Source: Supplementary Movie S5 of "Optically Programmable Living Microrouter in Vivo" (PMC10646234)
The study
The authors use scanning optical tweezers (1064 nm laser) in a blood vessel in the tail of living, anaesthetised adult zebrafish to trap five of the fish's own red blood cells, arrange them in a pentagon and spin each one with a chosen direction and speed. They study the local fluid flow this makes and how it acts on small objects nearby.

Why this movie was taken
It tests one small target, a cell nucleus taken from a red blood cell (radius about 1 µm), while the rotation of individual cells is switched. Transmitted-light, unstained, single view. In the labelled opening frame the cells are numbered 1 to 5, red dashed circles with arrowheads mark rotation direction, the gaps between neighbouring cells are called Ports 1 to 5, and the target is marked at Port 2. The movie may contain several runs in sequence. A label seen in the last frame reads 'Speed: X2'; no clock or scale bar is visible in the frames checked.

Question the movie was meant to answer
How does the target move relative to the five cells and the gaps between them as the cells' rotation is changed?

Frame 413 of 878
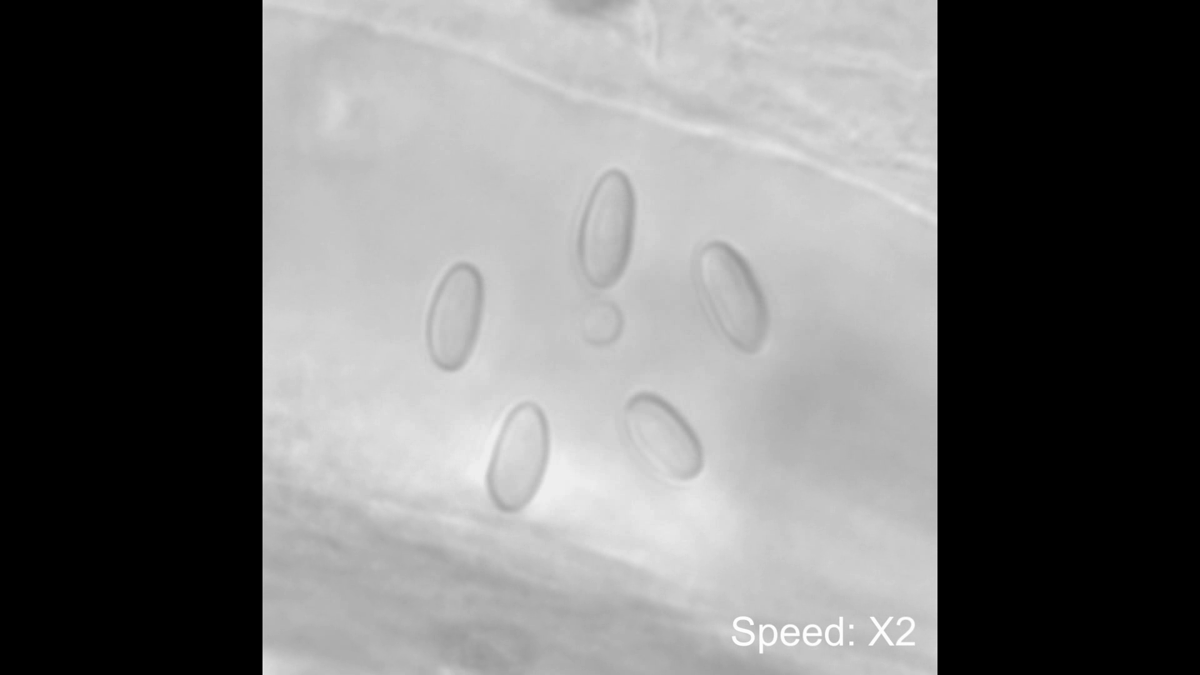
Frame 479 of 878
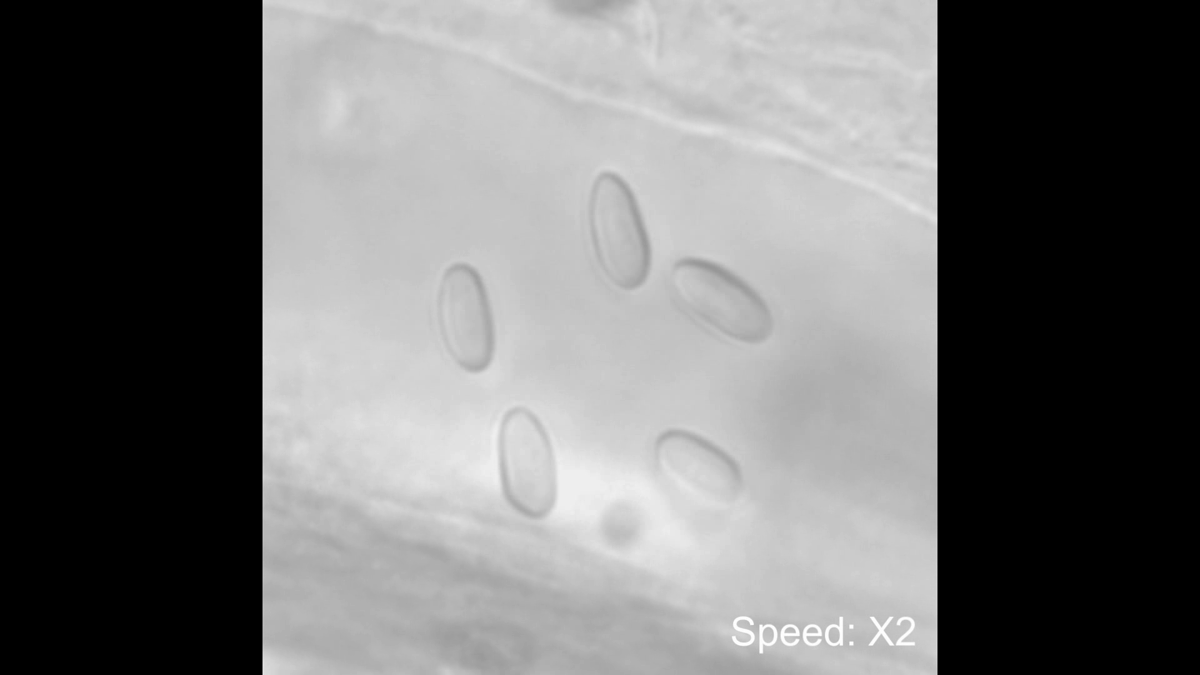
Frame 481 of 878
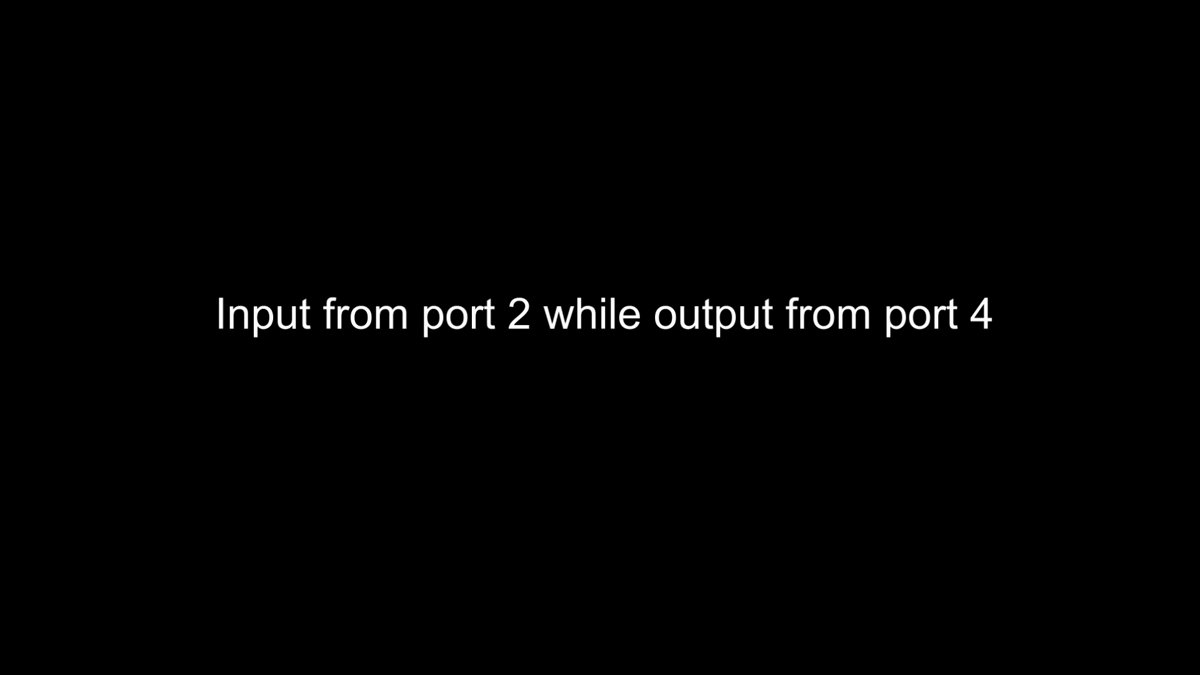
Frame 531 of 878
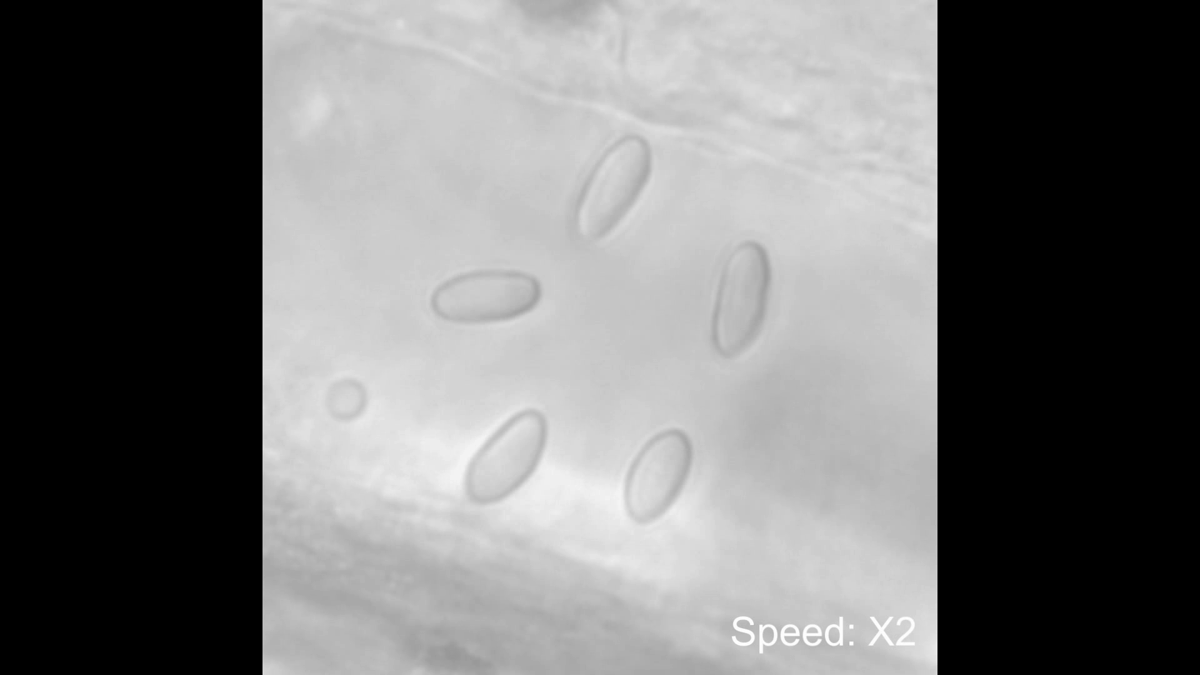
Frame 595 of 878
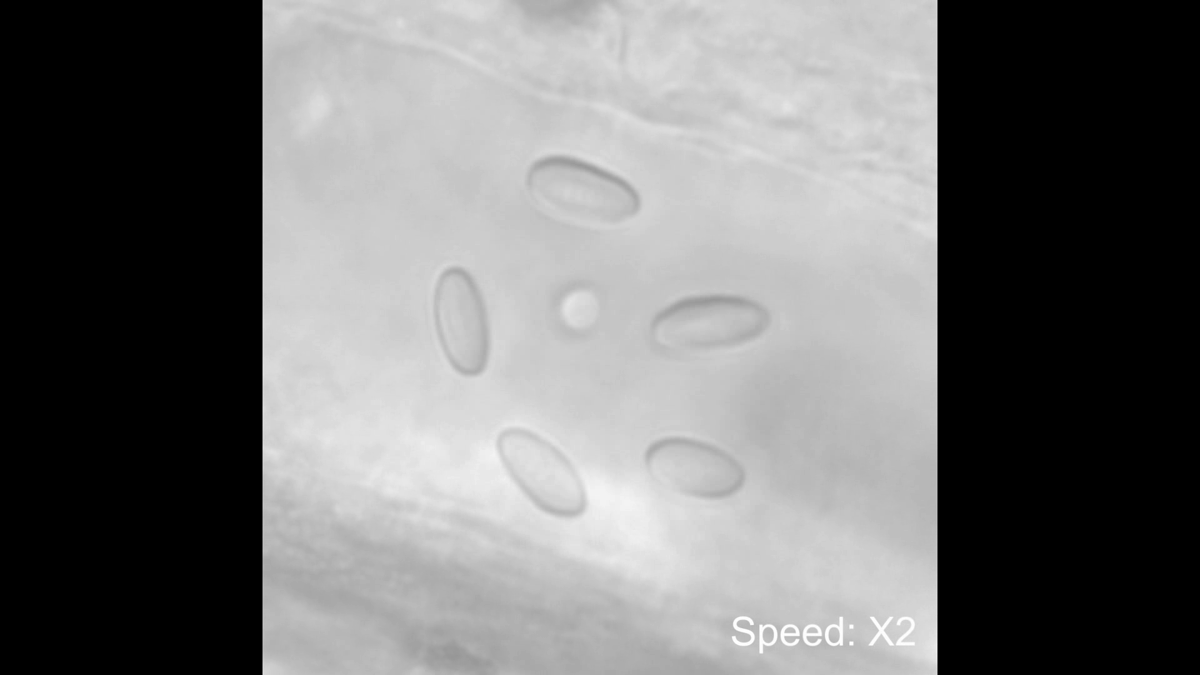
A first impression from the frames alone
The nucleus tends to change from pale to dark after release, suggesting drift in depth. Seen: in runs 2, 3 and 4 the nucleus starts as a pale disc and ends dark (pale at 381-428, darker at 452, dark and blurred at 475-479; bright at 593-617, grey at 641, dark at 664; pale at 759, grey at 782, dark at 821-877). In run 1, which has the shortest time inside, it is still pale at its exit (255-257). The order is similar in the three longer runs but the rate differs, and it is already dark in run 4 at a time after release when it is still pale in run 2. Inference: the nucleus leaves the focal plane in one preferred direction. Sinking of a dense nucleus, push from the laser, or a secondary axial flow made by the spinning cells could each cause this. It matters because flow along the optical axis would make the ring a three-dimensional pump and limit how long cargo can be held.

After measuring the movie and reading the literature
Spun-in nucleus drifts in depth, not one way
A tiny cell nucleus let go among five laser-spun red blood cells darkened, as if drifting down out of focus, in 3 of 4 runs of this movie, but across all 14 passages tracked in four movies only 7 darkened, so a preferred direction or a vertical pump is not shown.

A red-cell nucleus parked outside a pentagon of five spinning red cells is drawn in through Port 2, circulates and leaves by a chosen port. The first reader saw it go from pale to dark and proposed depth drift in one preferred direction.

What cannot be tested comes first: these movies hold no depth calibration, no still-cell control and no mirrored rotation in the same ring. What could be tested, a common direction, came out against: across the main movie and three others, 7 of 14 tracked passages darken, 3 brighten and 4 show no net change.

The darkening itself is seen in 3 of 4 runs. All four begin at similar faint contrast (-3 to -7 grey levels). In the hold it falls in run 2 (+4 to about -14 before the bright wall), run 3 (+21 to -13) and run 4 (-3 to -18). Run 1 is flat for about 5 s. The dark rim widens when the centre is bright and shrinks when it is dark, while the lower vessel wall stays in the same focus. Contrast does correlate with background in runs 2 and 3, but not in run 4.

Run 3 does not start bright: it brightens within a few frames as it passes cell 3 (579-583) and only then darkens. Such a kick is not general: 3 of 7 tracked entries brighten, 4 darken at least briefly.

The sign is an inference. A simulated weak sphere is bright upstream of focus and dark downstream; the Methods describe top light, inverted objective and upward laser. Dark would mean below focus, so runs 2-4 go down with gravity and against the laser. About 2 µm in 5 s suits both Stokes sinking of a slightly dense nucleus and Brownian spread. Which of these acts is untested; the three brightening passages and flat run 1 speak against sinking alone, and the smoothness of run 3 against diffusion alone.

Both senses of rotation give brightening in S4, so a pump set by spin direction is not supported; a ring-specific axial flow is not excluded.

The paper's text, supplement legends and Fig. 4 leave target depth unmentioned; other figure images were not opened. The nearest paper opened, PMC6418258, let targets settle on the floor to avoid controlling z. Only the in vivo example is new.

Verdict: probable depth drift, ordinary causes most likely, preferred direction not shown.

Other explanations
1. Laser push as cause of the darkening: 0.05. Under the stated geometry darkening is motion against the beam. An unstated upright geometry would reverse this. As cause of brightening near cells it is possible but inconsistent (3 of 7 entries).
2. Secondary axial flow of the ring: 0.1. For: directed change within run 3 and run 4, and unequal cells. Against: an ideal mirror-symmetric planar ring in Stokes flow has no mean axial flow at its centre; same-sense rings go both ways (cells clockwise: darkening in runs 2-4, brightening in S4 clip 1) and reversed cells in S4 clip 2 also brighten. These are different vessels and rings, so not a clean test.
3. Brownian motion alone: 0.15. Three of three same-sign runs has p=0.25 two-sided, and mixed signs elsewhere fit it; the smoothness of run 3 does not.
4. Residual blood flow tilted in depth (paper: flow <30 µm/s): 0.1, not tested.
5. Focus, background or illumination change: 0.05. A check (lower wall) and run 4's constant background argue against; the background correlation in runs 2-3 and the weaker correlation of the top region are not fully explained.
6. Change in the nucleus itself: 0.03. S6 target 2 is pale, dark, then pale again, one reversible case of one.

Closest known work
PMC6418258 (opened, passages) is the nearest: indirect hydrodynamic trapping with optically driven micro-rotors. Same: planar flow control leaves the third dimension uncontrolled; targets were sedimented to the floor, "eliminating the need to hydrodynamically control their motion in the third spatial dimension". Different: in vitro silica beads on a surface. Left as new: only the in vivo example, that a suspended nucleus in a red-cell ring drifts through focus within about 5 s, with mixed sign between recordings.
PMC7375249 (opened, passages): the earlier red-cell switch in zebrafish; limited manipulation along the optical axis is stated; no target drift in the passages read.
PMC13161375 and PMC12893283 (abstract openings only): 3D flows or torques by other mechanisms.
Contrast inversion through focus is established optics; two searches found no relevant paper, so here it rests on a check.

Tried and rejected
Frame splicing within runs: rejected. Focus drift: rejected on the lower wall; the top region is too featureless to decide. Bright wall behind the nucleus: rejected for run 4, affects the last frames of run 2. "Always darkens if long enough": rejected by S3/S4 brightening clips. "Beam kick on every entry": rejected, 3 of 7. First S3 tracking lost the target and was redone; some low-contrast frames (S3 output 307-325, 337, 343; S4 clip 1 111, 165; S6 163) are still missed, and the last two crops of one S4 separation track (681, 685) are off target. Exact depth was not computed.

